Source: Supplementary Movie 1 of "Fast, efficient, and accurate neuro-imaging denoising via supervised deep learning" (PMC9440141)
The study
The authors train a convolutional neural network on pairs of C. elegans images, one taken at low laser power (noisy, low signal-to-noise ratio, SNR) and one at high laser power, and test how well it can predict the clean image from the noisy one.

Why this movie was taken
It gives examples from whole-brain images. Three panels side by side show three different animals, each a single z-plane from a 3D stack. L4 hermaphrodites were held still in a microfluidic device and imaged by swept-field confocal at 40x, 10 ms exposure. Strains are ZIM504 (GCaMP5K in neuronal nuclei) and OH16230 (GCaMP6s and TagRFP-T in neuronal nuclei). Red is probably TagRFP-T and green a GCaMP, but panels are not labelled by strain. The printed label says whether the raw image ("Low SNR") or the network output ("Deep Denoised") is shown. This is not a time-lapse: changes between frames are changes of display, not of the animal. Scale bar 5 µm.

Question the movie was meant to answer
How does the network's output compare with the noisy input, in background and in the visibility of individual nuclei?

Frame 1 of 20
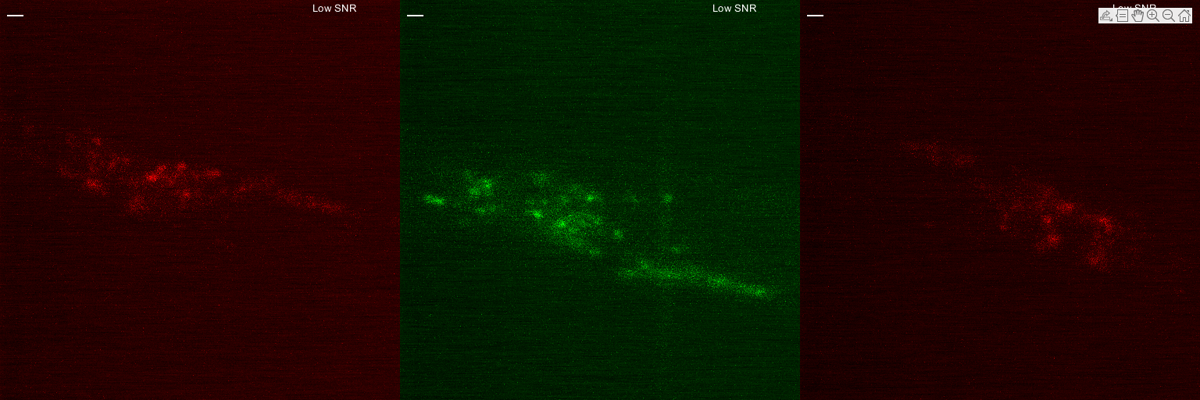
These are the head nervous systems of three L4 C. elegans hermaphrodites, each seen in one optical section. Most of the worm's 302 neurons sit in head ganglia packed around the nerve ring, with cell bodies only a few micrometres across and touching. Confining the reporter to nuclei leaves dark cytoplasm between neighbours, so each neuron can be counted and followed. When a neuron depolarizes, calcium enters through voltage-gated channels and also rises in the nucleus, where it brightens GCaMP; TagRFP-T ignores calcium and marks where nuclei are. Low laser power spares the neurons bleaching and light damage but yields few photons in 10 ms, and the test is whether a network can recover the nuclei from so little light.

In these raw images, each animal's neurons form an elongated cluster. In the probable GCaMP animal, the brightest nuclei stand out as grainy spots, while a central group merges into haze, probably crowded or out-of-plane nuclei. Beyond that group runs a narrow streak about 50 µm long and 5 µm wide. Its shape suggests the retrovesicular ganglion, which lies behind the lateral, dorsal and ventral ganglia (PMC8032398), and perhaps the start of the ventral nerve cord. In the two probable TagRFP-T animals, only the brightest nuclei clear the speckle. Brightness differences between GCaMP nuclei could reflect calcium, expression or depth, and one still plane cannot separate these.

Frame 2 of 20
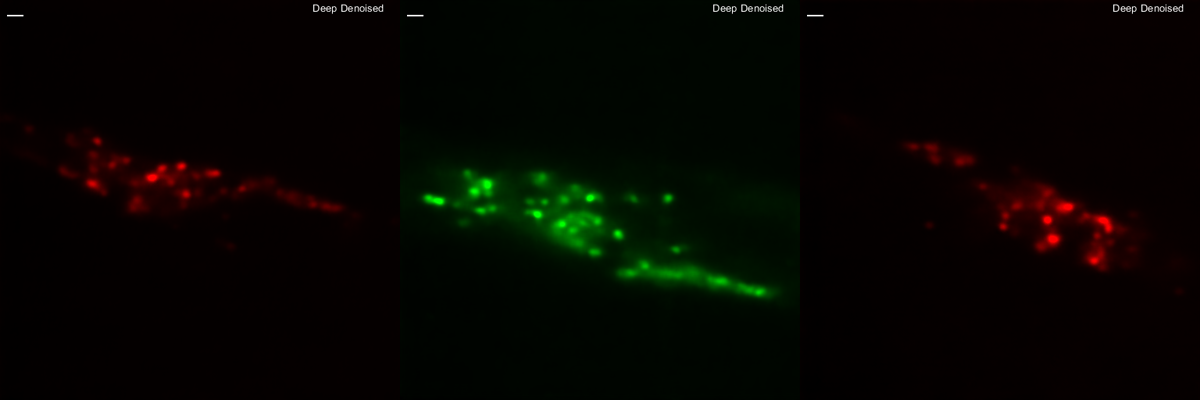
The neurons have done nothing new: these are the same three sections, now as the network's output, and what changes is how many nuclei can be told apart. Outside the ganglia the speckle drops to near black. In the probable GCaMP animal, a grainy patch at one end of the cluster separates into two bright nuclei with dimmer neighbours. The central haze resolves into several nuclei over a smooth glow, which supports crowding and probably also light from neurons above or below the plane. The narrow streak becomes beaded, as expected for nuclei lined up in a ganglion or cord, though some still merge.

Both probable TagRFP-T animals also show more distinct nuclei, including a short row apart from the main cluster in one. The clear nuclei sit on signal already present in the raw images, so they are probably real neurons. The faintest need the high-power image as a check, and their sharper contrast does not mean higher calcium.

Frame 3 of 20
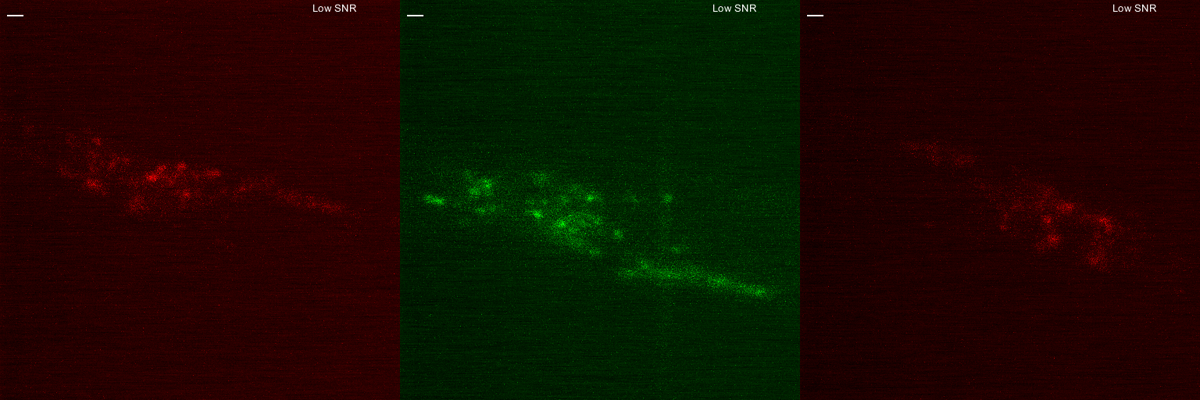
The neurons have not changed: the display returns to the raw images of the same three sections, so the fading of nuclei into speckle is not a fall in calcium. It does let each predicted neuron be checked against the photons collected. In the probable GCaMP animal, the brightest nuclei and the close pair at one end of the cluster sit on clear raw signal. An arc within the crowded central group is also faintly present, so the network did not invent it, though whether it is a row of touching nuclei or out-of-plane light is unclear.

The dimmest distinct neuron of the end group, lying just outside it, is hard to pick out by eye, yet its patch is about three times as bright as its surroundings, so it too is probably real. The order of brightness is also largely the same in the two displays: nuclei that are bright here are bright in the output. An isolated nucleus at the edge of the central group ranks only a little higher in the output than here. That matters because calcium is read from GCaMP intensity, but agreement with the noisy input does not show that either display gives the neuron's true brightness, and the brightest nuclei reach the top of the output's display range.

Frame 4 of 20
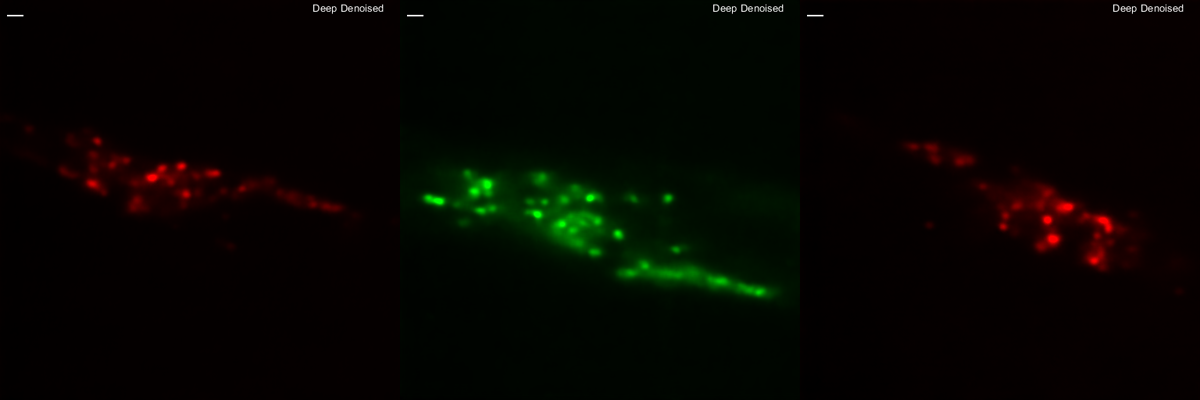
The neurons are unchanged; the network's output of the same three sections is back, so the sharper nuclei do not mean that neurons became active.

What the cleaner view adds is the layout of the ganglia. In the probable GCaMP animal, a small group of nuclei at one end is separated from the large central group by a gap of roughly 10 µm in which no distinct nucleus appears. The gap is not empty: a smooth glow crosses it at about a quarter of the average level of the bright pair in the end group. Both the gap and the glow are present in the raw image in the same proportion, so denoising did not create them. Because the reporter is nuclear, a region of axons and synapses should hold no nuclei. The gap could therefore be the nerve ring, with the anterior ganglion on one side, the lateral, dorsal and ventral ganglia on the other and the retrovesicular ganglion forming the narrow streak behind them, the same front-to-back order as in the worm's head (PMC8032398). That is a guess: the head is not marked, and a gap in one plane could also be pharynx or nuclei lying at other depths.

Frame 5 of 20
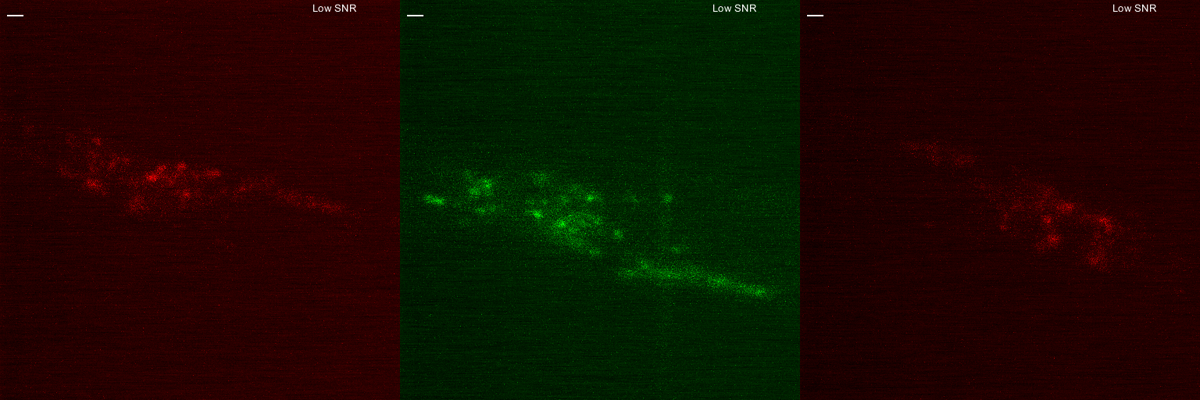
The neurons are again unchanged: the raw images of the same three sections are back, so the loss of distinct nuclei reflects too few photons, not quieter neurons.

This view bears on what fills the gap in the probable GCaMP animal. Between the small end group and the large central group, the signal is clearly above that outside the ganglia, at about a third of the central group's level, so fluorescence reaches the gap although no nucleus is distinct there. Blur from nuclei above and below is the likeliest source, with a little reporter outside nuclei also possible; neither settles whether this is the nerve ring.

In the probable TagRFP-T animals, the short row apart from the main cluster and the narrow tail of the other cluster both survive as weak raw signal, so these neuron groups are probably real. Their individual nuclei blur together here, so the number of neurons in each rests more on the network than their presence does.

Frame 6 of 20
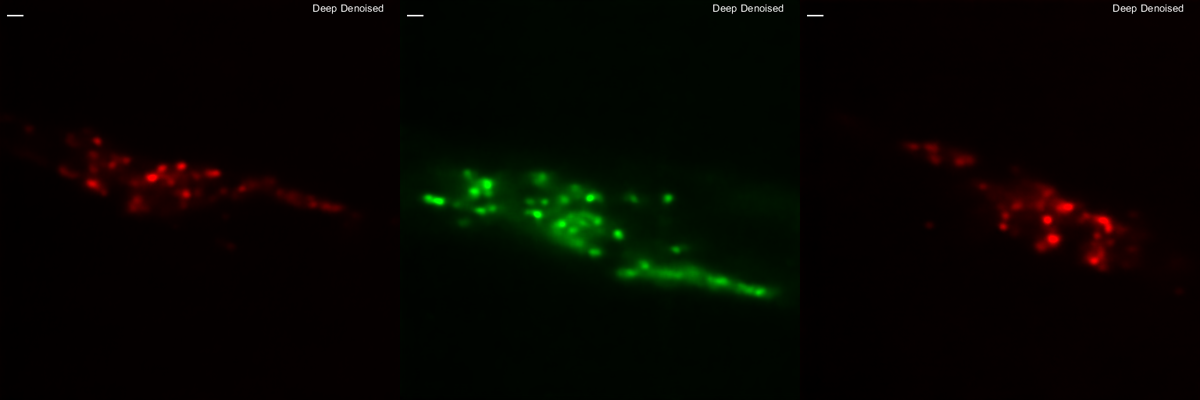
The neurons are unchanged; the network's output of the same three sections has returned, so the contrast is computed rather than physiological.

Nuclear size now helps with a question left open at the start: why some nuclei in the probable GCaMP animal are dim. A nucleus above or below the plane should look both dim and spread out. One at the edge of the central group fits this: it is 4–5 µm across here, against 2.5–3 µm for compact isolated nuclei, and a diffuse patch in the raw image. It may lie partly out of focus, but it could also be two touching nuclei, since its signal is uneven. A nucleus of similar peak brightness near one of the brightest is compact, 2.5–3 µm, in both displays, so depth explains its dimness less well; lower reporter expression or lower calcium is more likely, though the network may also have altered its size or brightness. Depth can thus be partly judged from one plane, but expression and calcium cannot be separated without following the same neuron over time.

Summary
C. elegans packs most of its neurons into head ganglia around the nerve ring. Nuclear reporters leave cytoplasm and neurites dark, so neighbouring neurons can be separated. GCaMP brightness rises with calcium when a neuron depolarizes, whereas TagRFP-T marks position regardless of activity. Low laser power spares the cells but yields few photons per 10 ms exposure, too few to separate crowded or dim nuclei.

The neurons did nothing over the movie. Three animals, one plane each, appear as raw images in odd frames and as network output in even frames, and the same two displays alternate unchanged through all 20; I describe frames 1 to 6. Frame numbers are not biological time here, and no change between frames reports calcium. In the raw frames, the brightest nuclei stand above speckle and crowded groups merge into haze. In the output, the probable GCaMP animal shows a small end group, a large central group and a beaded streak, probably the retrovesicular ganglion, and both probable TagRFP-T animals show more distinct nuclei.

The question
The network's output makes individual nuclei much easier to see and nearly removes the background speckle (frames 1, 3 and 5 against 2, 4 and 6). Close pairs separate, the central haze resolves into several nuclei, and the streak becomes beaded. A soft glow remains around crowded nuclei, as it does in the raw image, and some still merge. Almost all distinct recovered nuclei sit on raw signal, so their positions are credible, and their order of brightness closely follows the raw order (rank correlation 0.96 or more in each animal).

The movie answers the visibility question clearly, but accuracy only partly. Without the matching high-power image, the faintest nuclei, their sizes and their true brightness cannot be verified, and the brightest nuclei saturate the display. The study's Supplementary Movie 2 gives that comparison for another ZIM504 recording: in four sampled frames, 82–94% of the output's peaks lay within about 1 µm of a high-power peak, and brightness order agreed closely. That is a projection in which the noisy input already agreed as well, so it is an easier test. With single stills, the present movie cannot show whether calcium signals survive denoising.

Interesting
Nuclei in the probable TagRFP-T animals also differ strongly in brightness (frame 2), although TagRFP-T ignores calcium. Expression and depth therefore probably vary between neurons, and GCaMP brightness alone is a poor guide to activity. My confidence is moderate: the reporter is inferred, and OH16230 may be a NeuroPAL strain, as the related OH15500 is (PMC8032398), in which other red-emitting proteins that differ between neurons could add to the signal. OH16230 carries both reporters, so full stacks in both channels over time would allow GCaMP to be compared with TagRFP-T in each neuron.

A gap of roughly 10 µm, crossed by a glow but without distinct nuclei, separates the end group from the central group in the probable GCaMP animal (frames 2, 4 and 6). It could be the nerve ring, whose axons and synapses lack nuclei. The order end group, gap, central group, streak matches the head ganglia, and ZIM504 in Supplementary Movie 2 shows a similar layout. My confidence is moderate, since one plane could also cross pharynx. A cytoplasmic or synaptic marker in the same stack would test this.

Faint bands run beyond the cluster, away from the tail, in one probable TagRFP-T animal and beyond the short row in the other, and are weakly present in the raw images (frames 1 and 2). They could be dendrite bundles with leaked reporter, since amphid neurons send dendrites to the nose (PMC11238089). This is a guess, and a dendrite marker would test it.

Two nuclei in the GCaMP animal lie apart from the clusters, across from the streak, and are clearly present in the raw images. They could be pharyngeal neurons or outlying head neurons. Their presence is very likely, their identity a guess. NeuroPAL colour coding could identify them.

